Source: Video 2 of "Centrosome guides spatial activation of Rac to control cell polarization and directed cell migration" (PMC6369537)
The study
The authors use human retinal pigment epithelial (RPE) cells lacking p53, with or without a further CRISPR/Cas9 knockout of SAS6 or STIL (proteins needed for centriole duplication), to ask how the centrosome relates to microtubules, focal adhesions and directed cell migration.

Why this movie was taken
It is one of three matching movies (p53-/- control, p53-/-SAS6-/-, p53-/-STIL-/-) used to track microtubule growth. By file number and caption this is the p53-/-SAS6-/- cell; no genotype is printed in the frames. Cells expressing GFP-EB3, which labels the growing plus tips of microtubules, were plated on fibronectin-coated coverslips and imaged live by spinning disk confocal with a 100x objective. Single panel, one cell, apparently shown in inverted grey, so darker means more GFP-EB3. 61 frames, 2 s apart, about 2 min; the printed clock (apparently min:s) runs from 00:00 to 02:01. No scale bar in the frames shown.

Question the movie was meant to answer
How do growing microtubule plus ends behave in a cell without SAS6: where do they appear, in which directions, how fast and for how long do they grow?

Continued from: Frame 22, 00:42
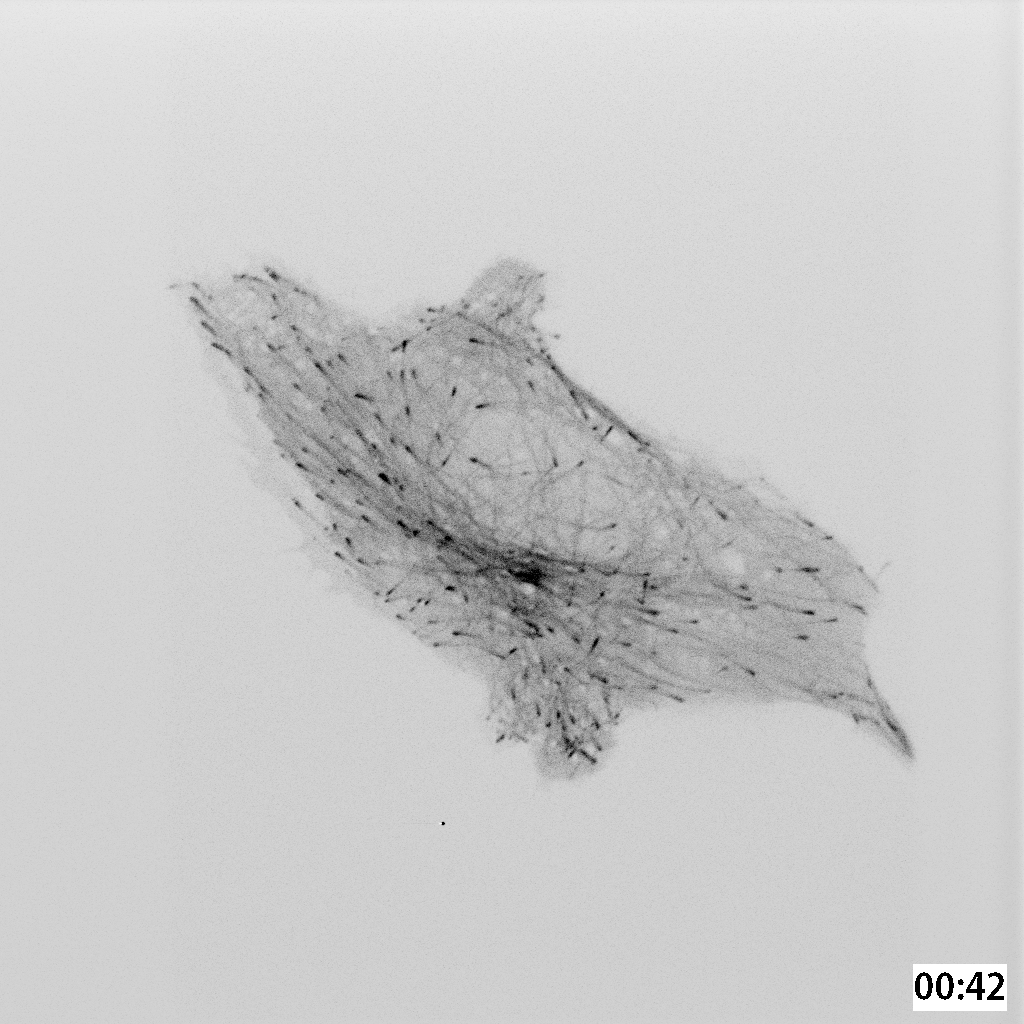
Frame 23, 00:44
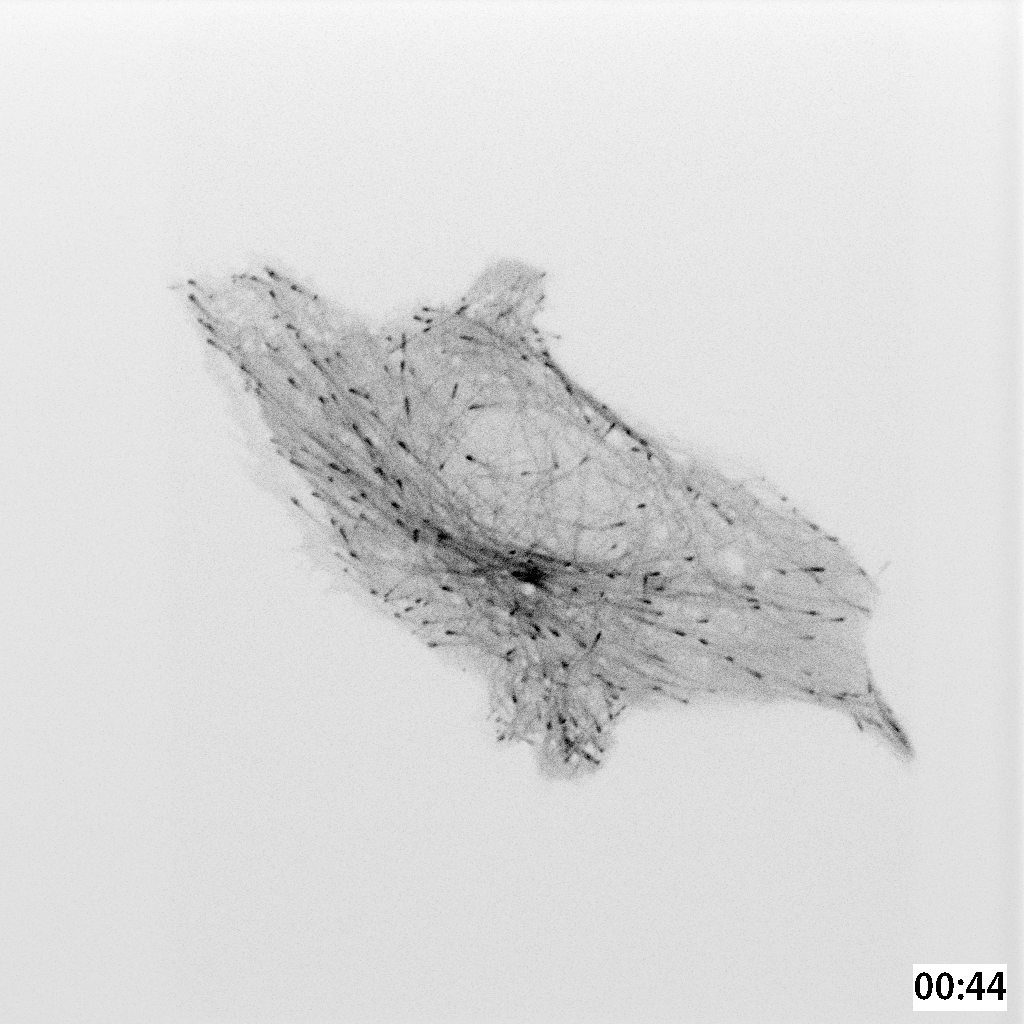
A growing plus end appears where none was visible two seconds earlier. A distinct EB3 comet now lies over the side of the nuclear region nearer the opposite end, with no neighbouring tip close enough to have supplied it in one ordinary step. That favours growth starting away from the focus, either by rescue of an existing microtubule or by new nucleation, but an end tilting into the confocal plane would look the same.

At the concave edge, the comet crossing the marginal bundle grows on until its tip meets the bundle. Whether it will turn, stop or pass through is not yet visible.

Both inward-growing ends keep advancing. The one near the lower protrusion steps on toward the focus, and the crosswise one moves another ordinary step toward the nucleus although longitudinal tracks now run across its path. A comet lying along those tracks touches its tip, but is probably a separate microtubule.

Beyond the vesicle-like spot, tips continue to separate, and outward growth continues at both ends around the unchanged focus.

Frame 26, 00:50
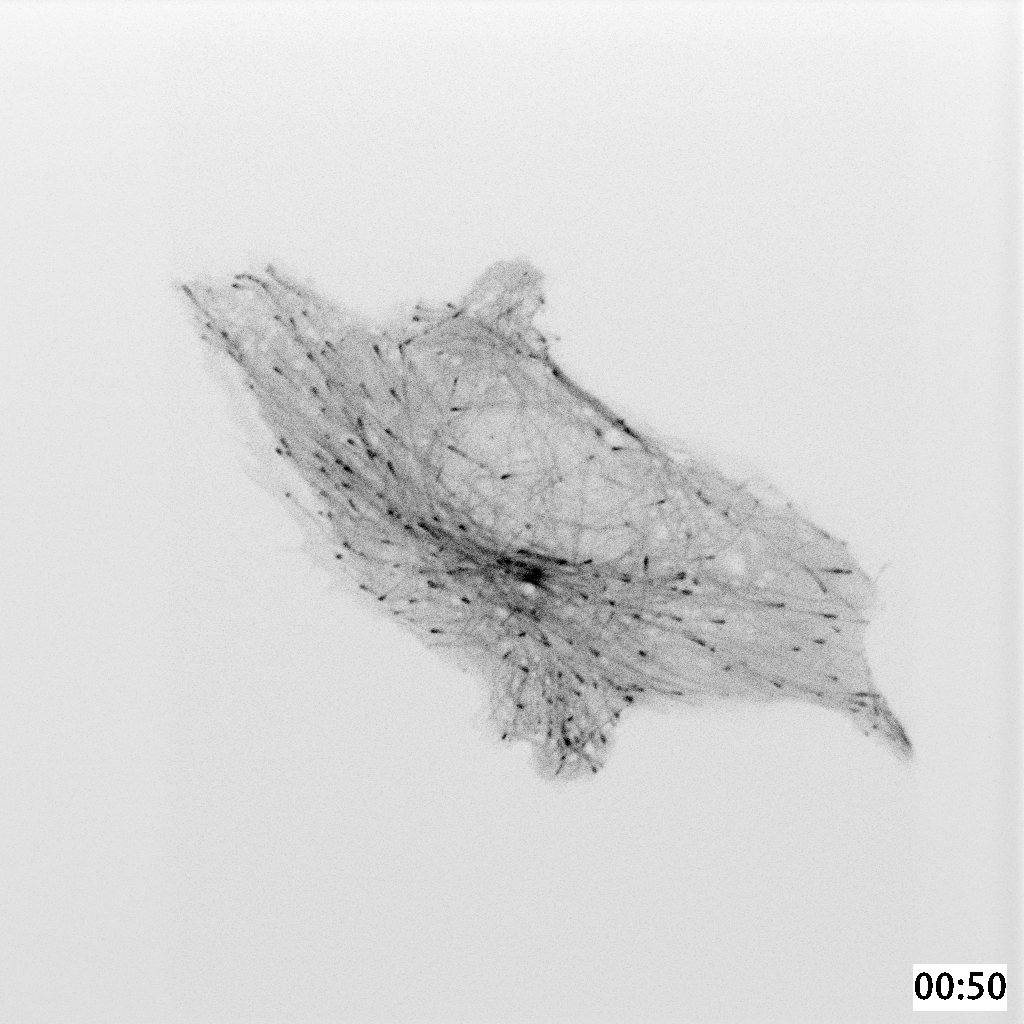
The microtubules can sustain growth even when they run against the main array. The crosswise end beyond the focus has advanced at every step toward the nucleus and still carries a distinct EB3 streak, even where longitudinal tracks cross its path. The other inward-growing end, near the lower protrusion, loses its clear comet; it may have paused, begun shrinking or left the confocal plane.

The end that had just appeared over the nuclear region now moves steadily outward, toward the opposite end of the cell. That confirms a growing microtubule, though not whether it arose by nucleation or rescue. Two neighbours persist on courses toward the long side.

At the concave edge, the crossing comet reaches the outer side of the marginal bundle and meets another comet travelling along it. Their joint EB3 spot then holds its place from 00:48 to 00:50, with no growth seen beyond it. Both ends probably slowed where they met, though overlapping tips cannot be told apart.

The focus stays put while dense parallel streaks extend along its nuclear side, toward the opposite end. Comets also advance along the long side, consistent with continued supply in both directions, but individual births remain hidden.

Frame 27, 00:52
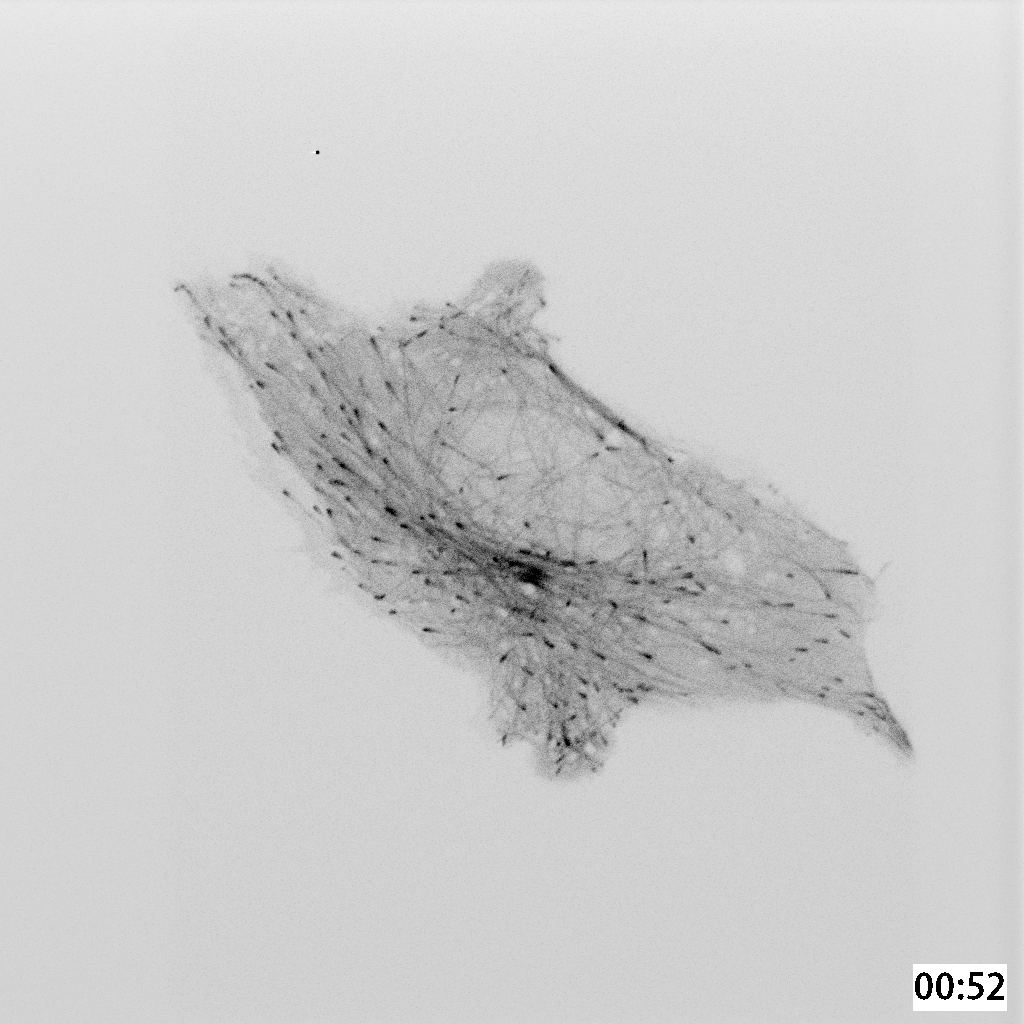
Plus-end growth is uneven from one microtubule to the next. Over the nuclear region, the brightest EB3 comet advances toward the long side at about the pace typical of this cell, a pair nearer the long side barely advances, and a neighbour takes a clear step. Comets leaving the focus toward the opposite end also cover different distances. In other cells EB3-tracked ends grow at a roughly constant mean rate with large random fluctuations [PMC8606533], so such differences over two seconds need not mean distinct states; growth tilted out of the confocal plane would add to them.

Distinct EB3 spots now appear where little or none was visible: over the upper nuclear region, at the nuclear border facing the long side, and at the concave margin beyond the vesicle-like spot. Rescue or local nucleation away from the focus could explain them, but each needs further movement to exclude ends entering focus.

The crosswise end keeps growing toward the nucleus at an undiminished pace. In the tapered end, comets still curve along the margin, probably deflected by the cortex. The focus and its parallel streaks persist.

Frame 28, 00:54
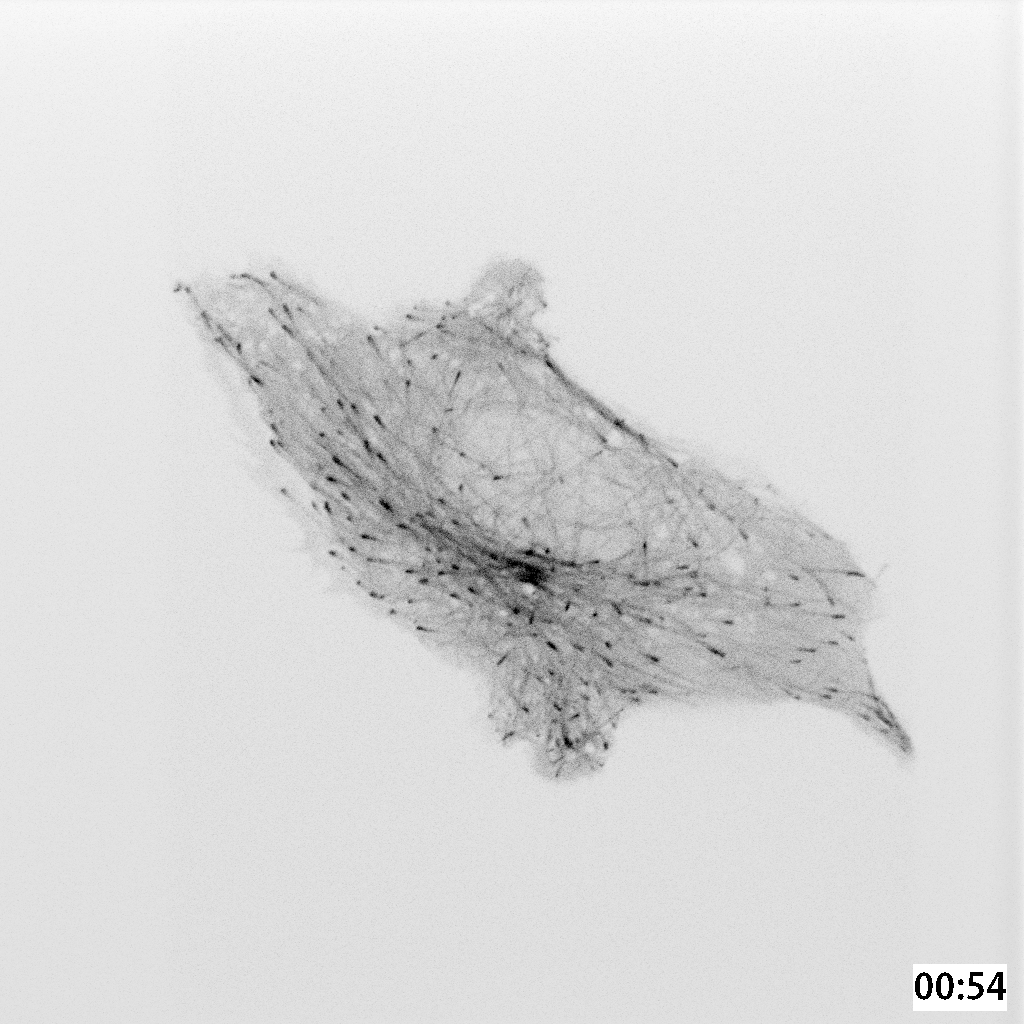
The short interval separates sustained growth from brief signals. Of the three ends that had just appeared, the one at the concave margin advances away from the upper protrusion and trails a streak, so it is a growing microtubule. Other comets farther along that edge inch toward the protrusion. This stretch of the marginal track, too, therefore carries growth in opposite directions and probably contains microtubules of mixed polarity, as expected if they do not all start from one centre.

The end at the nuclear border facing the long side also shifts upward along that border, so growth there is real though slow. The one over the upper nuclear region moves on but fades, as a short-lived rescue or an end crossing the confocal plane would. The end that appeared at 00:44 dims as well while still edging toward the opposite end.

The brightest comet over the nuclear region takes another step of ordinary size toward the long side and keeps its EB3, so this microtubule is growing steadily. EB3 decorates a growing end for only about two seconds in other cells [PMC8606533], so a real pause would show. The crosswise end continues toward the nucleus. The focus stays fixed while comets beyond it keep advancing toward the opposite end.

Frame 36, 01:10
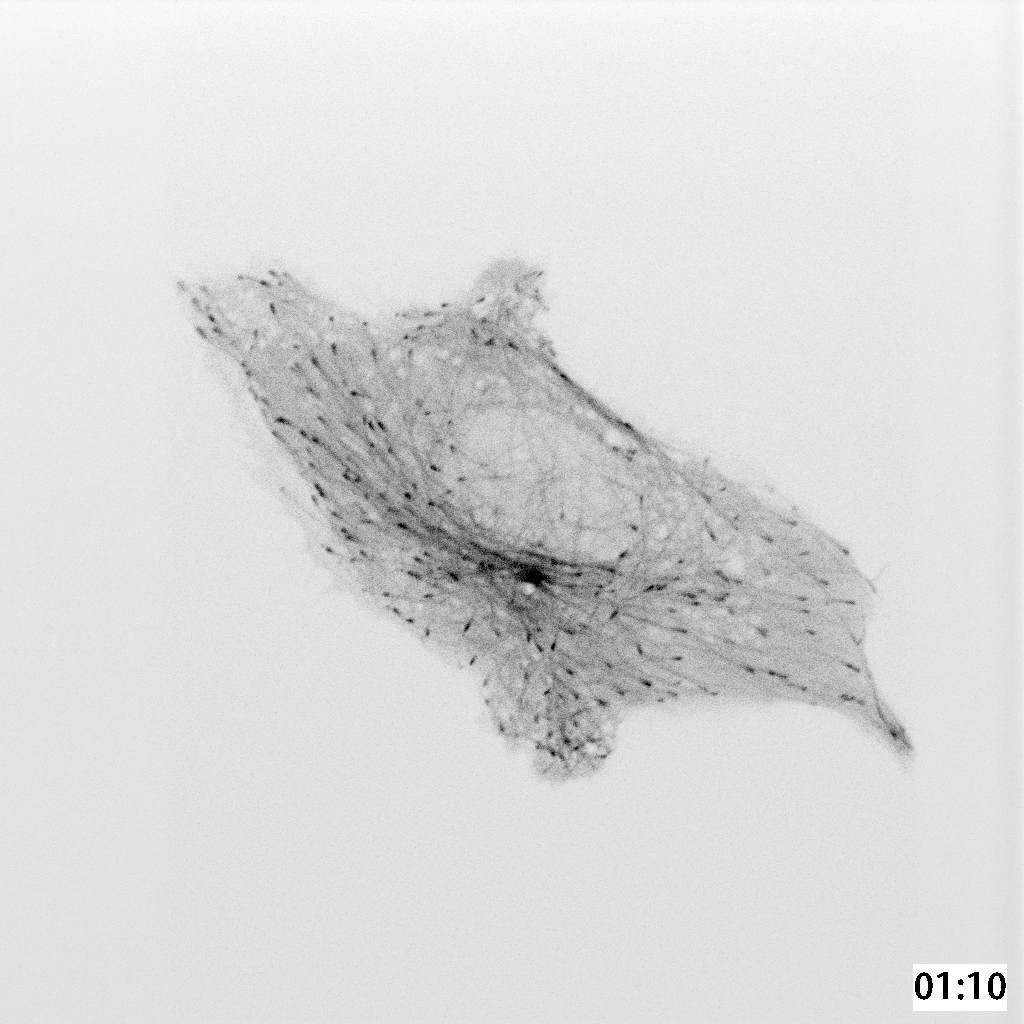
The area around the focus now sends a pulse of growth toward the small lower protrusion. EB3 comets gather just beyond the vesicle-like spot, form a dense streak pointing toward that protrusion by about 01:04, then spread into separate tips. This is the clearest release from here so far, but rooted ends passing through could still produce it. The focus keeps its place and its core is denser than before. Along the adjacent nuclear margin, comets line up end to end around 01:02, and the bundle persists after they become less distinct, so several microtubules probably grew along a shared track there.

A second source shows itself at the concave edge. A strong EB3 spot appears beside the pale vesicle there at 01:02 and by 01:10 has resolved into separate comets moving apart, away from the upper protrusion. Several ends that start together at one site, by nucleation or rescue, would look like this, though ends meeting at the vesicle could also overlap briefly.

Growth over the nuclear region has thinned, but what remains is persistent. The formerly brightest comet dims around 01:02-01:04, brightens again and keeps moving toward the long side, and the crosswise end has grown inward for over 30 seconds, now along the nuclear border. The cell outline barely moves.

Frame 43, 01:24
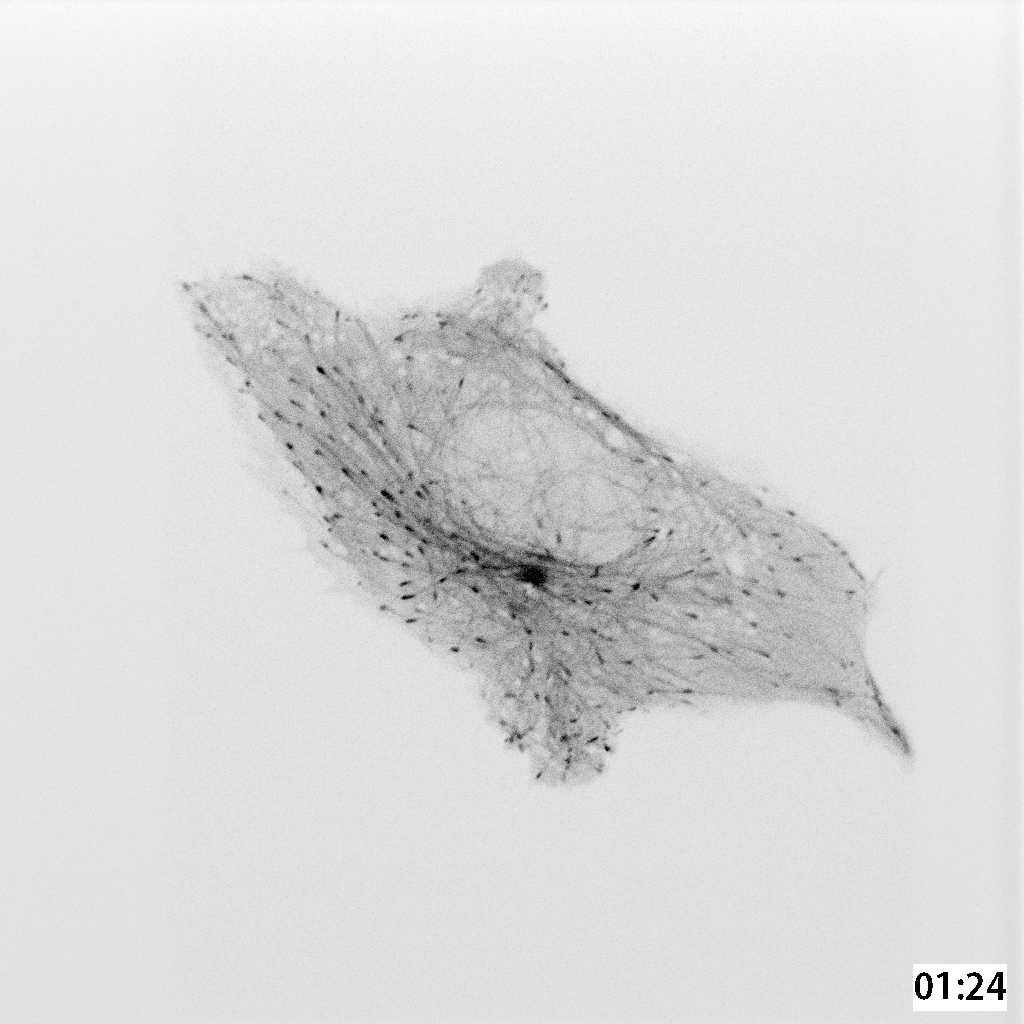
The cell keeps renewing growth from around the focus, now sending plus ends mainly along the long side and toward the nearby lateral margin. From about 01:20, short EB3 streaks lengthen away from the focus toward that margin; by 01:24 comets form a spreading set whose tails point back to it. Fresh comets also crowd the start of the long-side bundle. This strengthens the case for the focus as an outgrowth site, although births remain hidden in its dense core.

On the other side, the end of the nuclear-margin bundle extends and curves around the nucleus, with comets at its tip. Microtubules there are probably bent along the nuclear surface and guided by one another.

The earlier pulse into the lower protrusion spreads to its edges, where comets collect at the corners, consistent with ends reaching the cortex. The upper protrusion now holds fewer comets, so growth reaches different parts of the periphery unevenly while the outline changes little.

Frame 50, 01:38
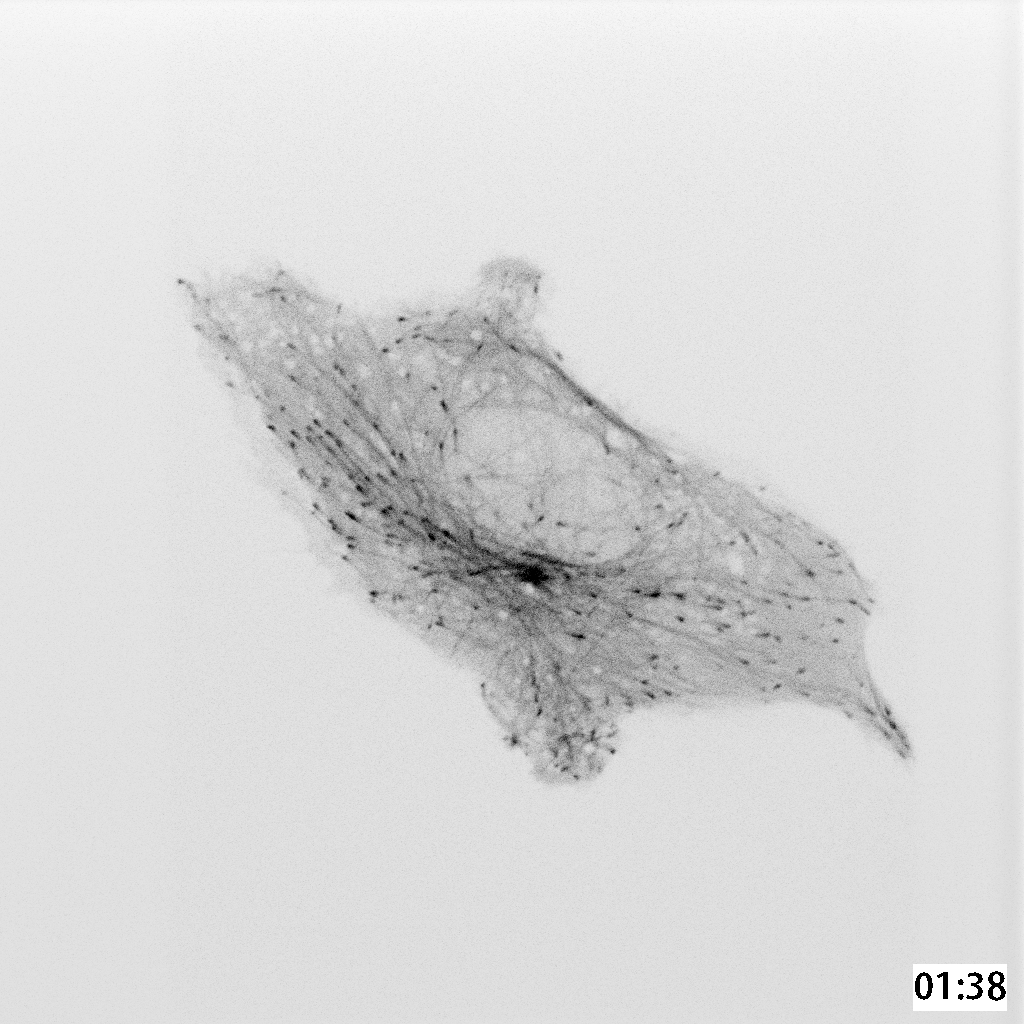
The cell now sends a strong pulse of plus-end growth along both of its main tracks at once. On the long side, EB3 comets crowd the parallel bundle near the focus around 01:32-01:34, where their signal rises by about 60% over that at 01:24 before they move on. On the other side, comets that formed a row just beyond the focus by about 01:32 spread along roughly parallel tracks, and by 01:38 they reach well toward the opposite end. The fan aimed at the nearby lateral margin thins as its tips near the edge. Output around the fixed focus therefore rises and falls, but its two long-axis directions can surge together, so they do not simply alternate; independent microtubules starting or resuming growth at uneven times could produce this.

At the concave edge, the bundle persists with fewer distinct comets, so older lattice outlasts the growth on it. From about 01:32, an end beside it bends inward over the nuclear border, creeping only slightly; it probably peeled off the bundle. At the nuclear border facing the long side, new comets climb toward the upper protrusion. They may follow the nuclear surface, but their origin is unseen.

